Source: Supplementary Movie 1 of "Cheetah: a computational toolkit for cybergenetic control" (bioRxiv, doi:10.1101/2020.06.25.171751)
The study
The authors present Cheetah, software that combines U-Net deep-learning image segmentation with cell analysis and feedback-control algorithms, and test it on time-lapse images of bacteria and mouse embryonic stem cells in microfluidic chips.

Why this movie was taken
It is the bacterial test case, an open-loop run (no feedback control) analysed afterwards. E. coli carrying a construct in which an orthogonal sigma/anti-sigma pair regulates GFP grow in a trapping chamber at 37°C. Top row, left to right: phase contrast, GFP fluorescence (green), Cheetah mask, and mask from ChipSeg, an Otsu-thresholding method; white in the masks marks pixels assigned to cells. The number in brackets is the frame number. Below, two graphs are drawn over time (min): average GFP fluorescence (a.u.; Cheetah solid green, ChipSeg dotted blue) and cell count (Cheetah solid black, ChipSeg dotted grey). Images were taken every 5 min for 24 h (289 frames) with a 100X objective; no scale bar.

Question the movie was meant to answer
How do the masks, cell counts and GFP measurements from the two segmentation methods compare over the experiment?

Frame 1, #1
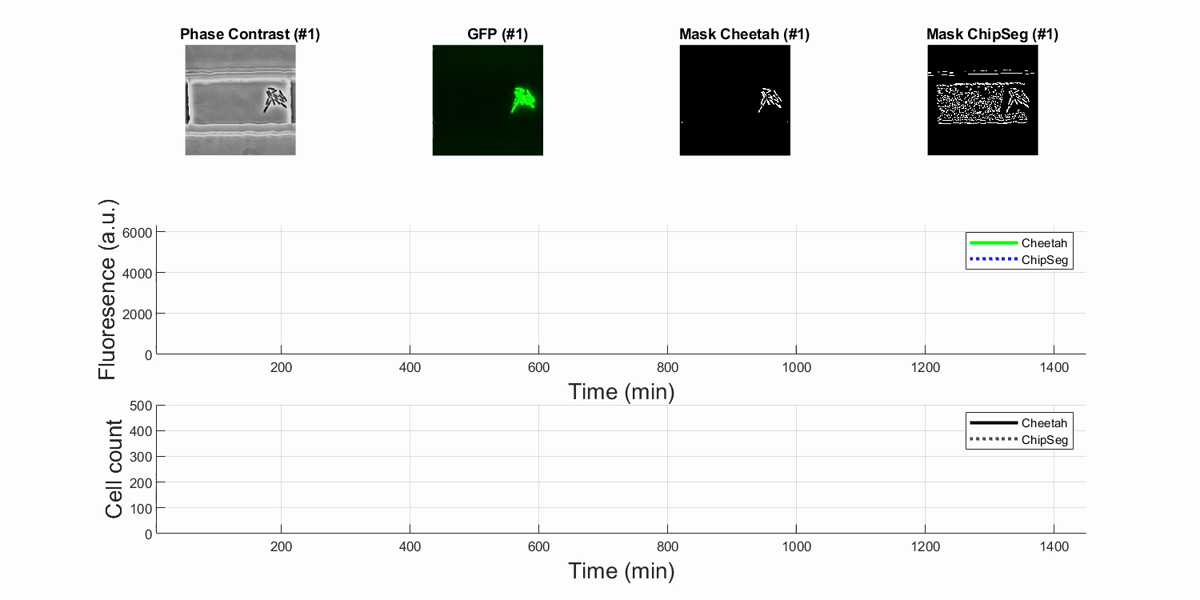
A small founder group of E. coli, about sixteen rods, sits clustered at one end of an otherwise empty trapping chamber, already expressing GFP. These cells carry a synthetic switch. In such circuits, an orthogonal sigma factor binds the host's core RNA polymerase and directs it to a promoter that native sigma factors barely recognise, while its anti-sigma partner blocks that binding and holds transcription down (PMC3817407). GFP therefore reports the balance of free sigma over anti-sigma, but because GFP is usually stable, its level also depends on dilution as cells grow and divide. The bright cluster shows that sigma activity is, or recently was, high enough to drive expression; one frame cannot separate ongoing synthesis from protein inherited from pre-culture.

With medium at 37°C, the cells should divide and fill the chamber, with surplus cells probably pushed out into the flow channels. No feedback corrects expression in this run, so the circuit is left to its own dynamics. The test is whether segmentation can recover them. Cheetah's mask follows the rods and leaves the floor almost blank, but fuses touching founders, which should lower its count. ChipSeg also assigns bare chamber floor and wall edges to cells, which should inflate its count and dilute its mean GFP while cells are sparse.

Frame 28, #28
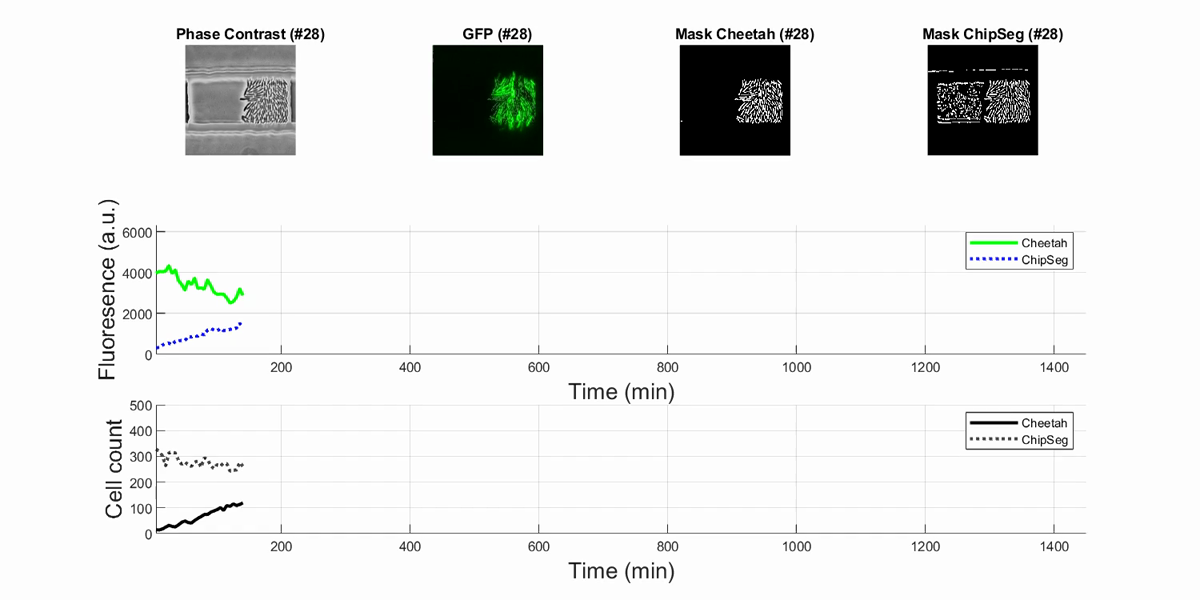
The founders are dividing fast and still making GFP. Sixteen rods become roughly thirty within 15 min as long founders split, and the colony's area doubles in about 30 min. Rods are already pushed out over one open side by about #4. Cheetah's count, which starts low at about a dozen because it merges touching founders, then reaches about 120 by 135 min. From sixteen, that is just under three doublings, one every 45–50 min, so the trap already retains fewer cells than it produces, although slower growth may add to the shortfall. The colony first spans the chamber's width, then its packed front advances along the length, now covering nearly half.

Mean GFP falls from about 4000 to 2500, then partly recovers to about 3000. Without synthesis, a sevenfold expansion would dilute stable GFP at least sevenfold, so sigma-driven transcription has evidently continued. The fall may not mean a lower expression state: the paper's single-cell readout of the same run (Supplementary Movie 4) shows no such decline, so it may depend on how the average is taken. Brighter and dimmer streaks suggest expression differs between cells or lineages.

ChipSeg reports the opposite, a falling count and rising GFP, because real cells are replacing falsely detected bare floor.

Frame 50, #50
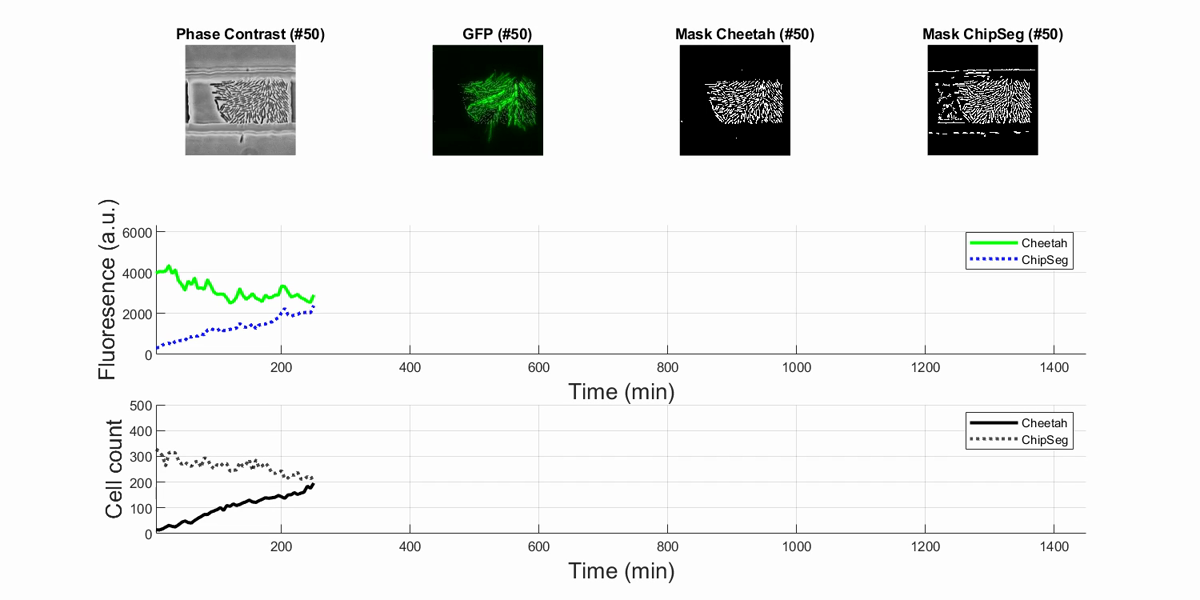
The colony keeps growing, but it now retains far fewer cells than it could produce. Cheetah's count rises from about 120 to 195 in 110 min, whereas the 30-min doublings of the first half hour would give well over 1000. Much of the shortfall is probably escape: a fluorescent rod now lies in the flow channel beside the trap, showing that cells leave it altogether, though slower growth may contribute.

Rods elongate and push along their long axes. A few files advance first as a finger from mid-front, then neighbours fill in its flanks, leaving a broad rounded front about three-quarters of the way along the chamber.

Mean GFP hovers around 2500–3300 with no sustained trend, so synthesis now roughly balances dilution by growth. Bright bands beside a dim patch near the front suggest that relatives share expression levels and stay together, probably through inherited GFP or regulators.

ChipSeg's readings approach Cheetah's mainly because less bare floor remains to misclassify; similar counts do not mean matching masks.

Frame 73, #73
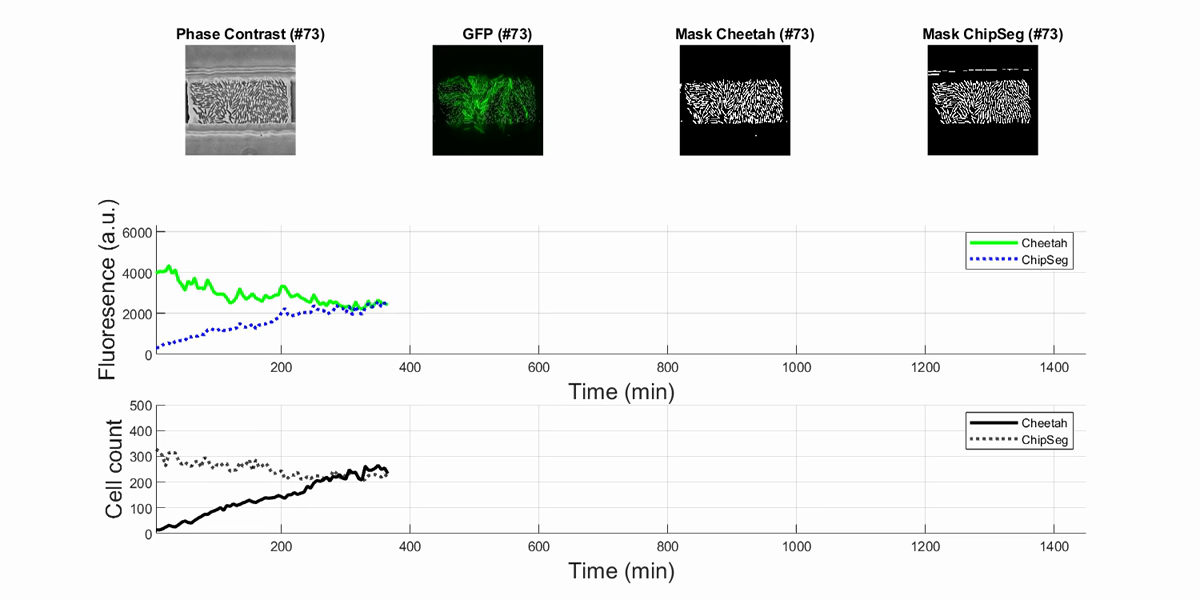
The colony has now filled the trap, switching from expanding into empty space to turning over within a fixed space. The front closes the last quarter of the chamber, again led by protruding files with gaps filled behind, and Cheetah's count levels off around 230–260. Rods or debris appear intermittently in both flow channels, fitting continued spillover, so a flat count probably means division is matched by loss rather than growth arrest. A brief dip to about 210 coincides with looser packing, but it rebounds too abruptly for division alone, so segmentation probably contributes.

Mean GFP drifts from roughly 2800 to 2200–2500, correcting my "no sustrained trend": dilution probably slightly outpaced synthesis before levelling. Expression remains patchy, with bright streaks fanning across the mid-chamber and dimmer cells at the founder end. Pushing and escape are probably reshuffling related cells.

With the floor covered, ChipSeg's count and GFP converge on Cheetah's, although it still marks a channel wall as cells.

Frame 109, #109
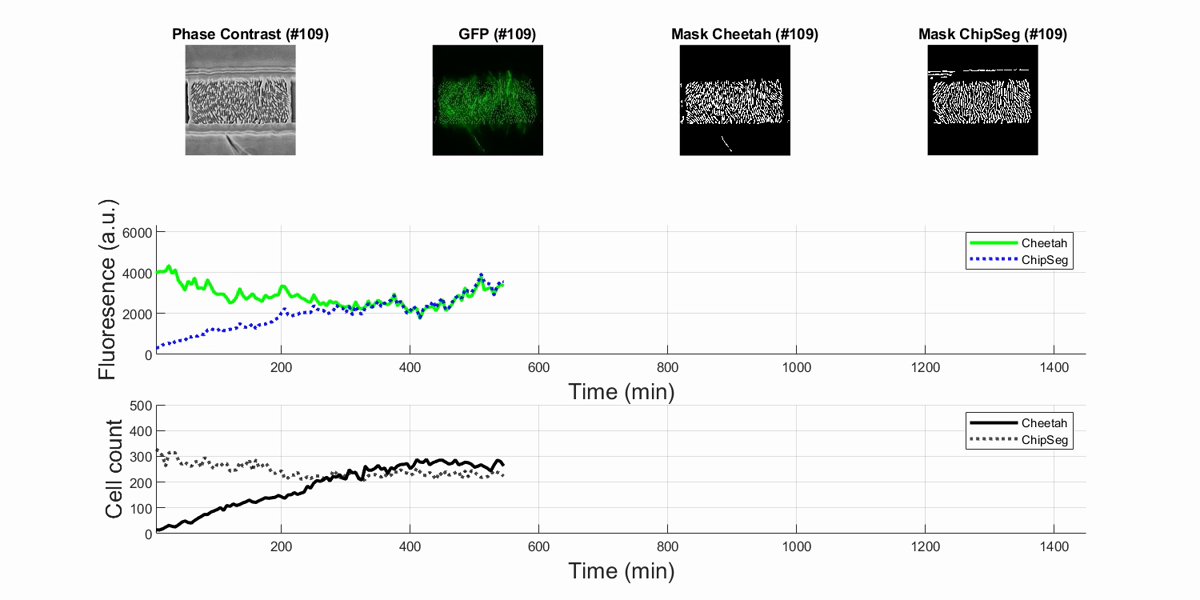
The full trap now holds a dense, turning-over population whose GFP rises without net growth in cell number. Packed cells shift from the midline toward both open sides between frames, fast enough for at least one doubling every 55–80 min, so growth continues and export balances it. Cheetah's count levels off at about 250–285, while mean GFP falls to about 2000 near 415 min, then climbs to about 3700 by 510 min before easing to 3200–3500. The outward push does not slow enough to explain the climb by weaker dilution, so more sigma-driven synthesis is likelier. A very bright pair of cells nearer the founder end stands out from about #94, then lengthens into a file running to the open side; by #109 many neighbours are comparably bright, so the rise is shared. The GFP picture is rescaled frame by frame, so only the plotted mean compares times.

From about #101 a long fluorescent rod stretches into a flow channel, possibly a filament that grew without dividing, perhaps under stress.

The two methods' mean GFP values now nearly coincide, ChipSeg reading about 5% higher during the climb, but their counts crossed: ChipSeg finds only about 220–250, probably because it merges touching cells. Cheetah errs too, marking the dark wall at the far end as cells.

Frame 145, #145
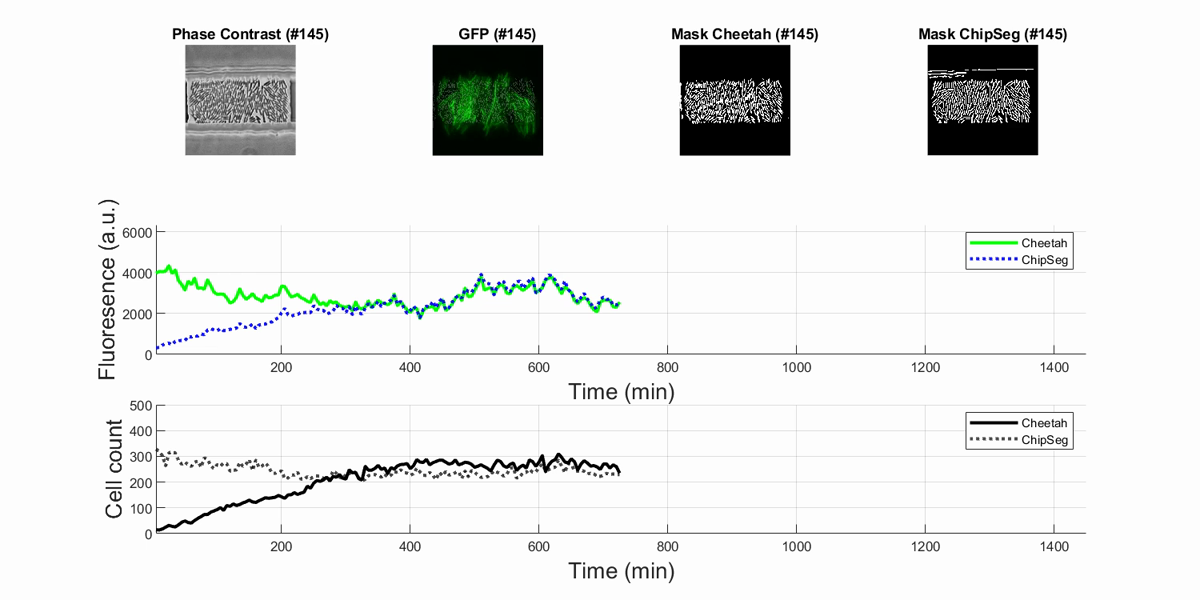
The trapped population keeps turning over, but its GFP does not hold the higher level. Mean GFP stays near 3000–3800 until about 615 min, then falls to about 2100 by 690 min before recovering slightly. Cells still move outward at a rate equal to a doubling every 65–100 min, a minimum estimate, and slowest late in this interval. Faster dilution is therefore not what changed. Dilution at that pace could account for most of the near-halving if sigma-driven synthesis dropped sharply; loss of bright cells may add to it.

One cell has become a true filament: from about #115 a single fluorescent rod without visible division sites spans nearly the full width of the mid-trap, many times its neighbours' length. It keeps making GFP, so division rather than expression has failed, perhaps through stress or expression burden.

Gaps open along one open side around #133 and the other around #139, and cells largely refill both by #145, while long rods come and go in the adjoining channel. Cheetah's count peaks near 305, then slips to about 240.

Broad bright bands again span the chamber's width, probably because surviving lineages expand as files toward the exits.

Both methods track the GFP fall, though ChipSeg still marks walls and Cheetah the far-end wall.

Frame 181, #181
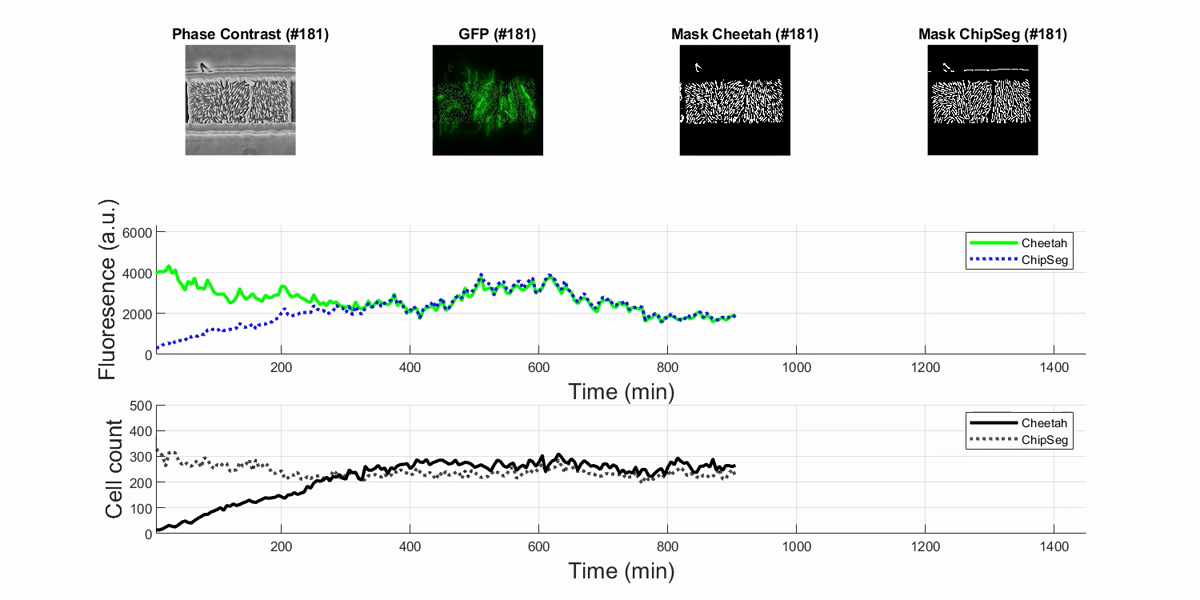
The trapped population settles at its lowest GFP level so far without dwindling, so the small recovery I noted after 690 min was only a pause. Mean GFP drops from about 2400 to 1700 by roughly 765 min, then holds at 1600–2000 for over two hours. Cells keep moving outward at a pace equal to a doubling every 75 min or so; at that pace stable GFP would fall about fourfold over the plateau, so weaker but ongoing sigma-driven synthesis must sustain it.

The last step down, about a quarter within roughly 10 min, is too quick for dilution. Loss of bright cells probably contributed, as gaps open around #151–155; the phase image stays sharp and both methods show the step, arguing against defocus or a segmentation error.

The filament across the mid-trap persists until about #171, bright beside dimmer neighbours, and is gone by #181: one undivided cell holding its place for over four hours. Around it cells leave and refill the trap: a side gap at #169 has closed by #181, and long rods come and go in the channels. Cheetah's count dips near 225, rebounds to about 295, and ends near 260, with ChipSeg lower.

By #181 the third of the trap farthest from the founder end is mostly dim, while bright files persist from the middle to the founder end, consistent with lineages holding different expression states.

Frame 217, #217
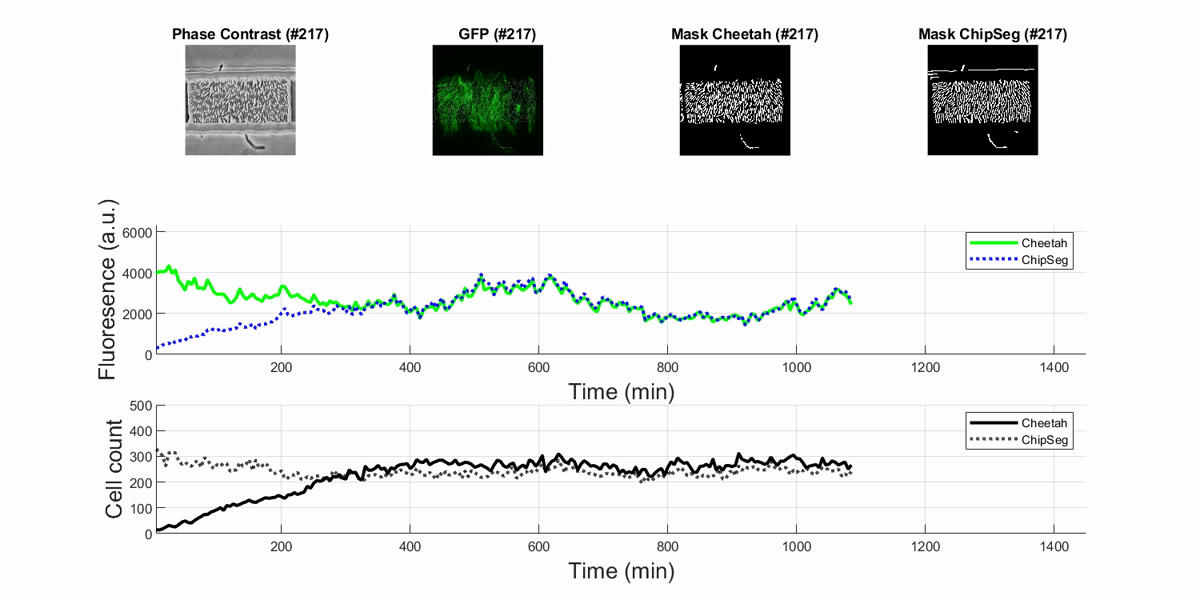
The trapped population moves out of its low-GFP plateau, so that state was reversible. Mean GFP doubles from about 1500 near 920 min to just above 3000 near 1065 min, then eases to roughly 2500–2800. Cheetah's count stays around 250–305, and cells still leave and refill the trap: a side gap at #205, with a bright filament-like rod stretching from it into the channel, has closed by #211. Outward movement changes little (a doubling every 75–80 min), so slower dilution cannot explain a doubling of GFP. Sigma-driven synthesis must have risen, probably through more free sigma, though enrichment of bright lineages could contribute.

The climb is jagged. The dip near 1010 min accompanies a falling count, so loss of bright cells may contribute, along with segmentation noise.

By #217 the pattern has reversed along the trap: the far third, mostly dim at #181, is now bright along with the middle, while the founder half has opened a dim zone containing one isolated, very bright misshapen cell. Expression patches are therefore not fixed in place, whether lineages moved or switched state.

The methods agree on the rise to within a few percent, ChipSeg reading slightly higher; ChipSeg still marks the channel wall and Cheetah the far-end wall.

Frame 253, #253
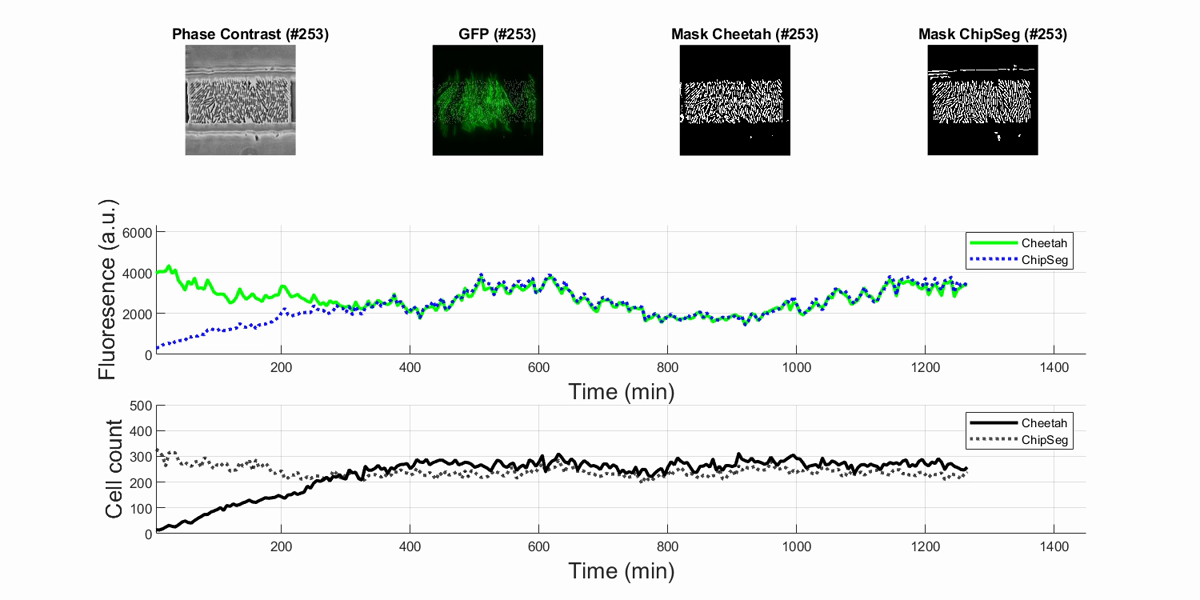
The trapped population completes its climb back to a high-GFP state and then holds it. Mean GFP rises from about 2600 near 1125 min to 3600 by 1145 min, then fluctuates around 3000–3600, near the level of the earlier high phase. So abrupt a final step may partly reflect which cells stay in the trap. Cheetah's count stays around 245–290, so a larger population does not explain the rise. Cells still leave and refill the trap: a side gap at #241 has closed by #247. Outward movement keeps its earlier pace, so holding about twice the GFP of the low plateau needs about twice the synthesis, probably through more free sigma. Two high phases do not establish an oscillation; slow drift in the uncontrolled circuit or medium fits too.

Not every cell takes part. By #253 bright files fill the far half and middle, while a block of cells in the founder half shows almost no GFP, with a thin fluorescent strip remaining against the founder-end wall. A coherent non-expressing block suggests a lineage that has shut down or lost expression.

ChipSeg again reads about 5% higher GFP, as in the first high phase, despite marking dark wall, which should lower its mean; Cheetah's masks probably include more dim pixels, including its false far-end wall. ChipSeg's count stays lower.

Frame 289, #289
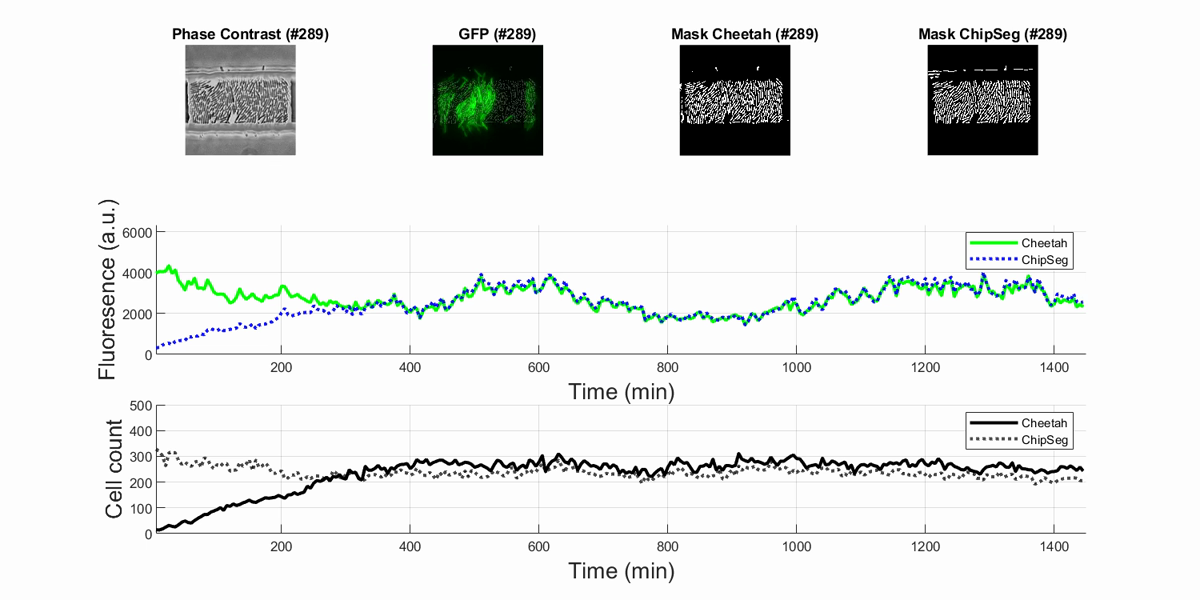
The trapped population leaves its second high-GFP phase, so the hold I described was temporary. Mean GFP fluctuates around 2800–3700 until about 1360 min, then drops by roughly a third within 40 min and ends near 2400. Cells still move outward at a pace equal to a doubling every 70–90 min, so dilution alone would take about 25–30%. So fast a fall implies that synthesis weakened sharply or that bright cells were lost or displaced. The lack of feedback leaves such drifts uncorrected, but two high phases still do not prove an oscillator.

A nearly non-fluorescent block of cells spreads through the founder half, from about a tenth of the trap's length at #253 to nearly a third at #289, with a bright strip surviving against the founder-end wall and bright files crowding the far half. Its packed rods look normal in phase contrast, so the signal loss is not loss of cells. The block's growth lowers the mean, and probably reflects a lineage that lost or silenced expression; cells freed from expression burden may grow faster, though that is a guess. Local gaps open along one side while rods appear in both channels, so turnover continues with Cheetah's count around 235–275.

The methods agree on the GFP drop, but ChipSeg reads slightly higher and finds only about 200–220 objects at the end, still including wall, so it probably merges crowded neighbours.

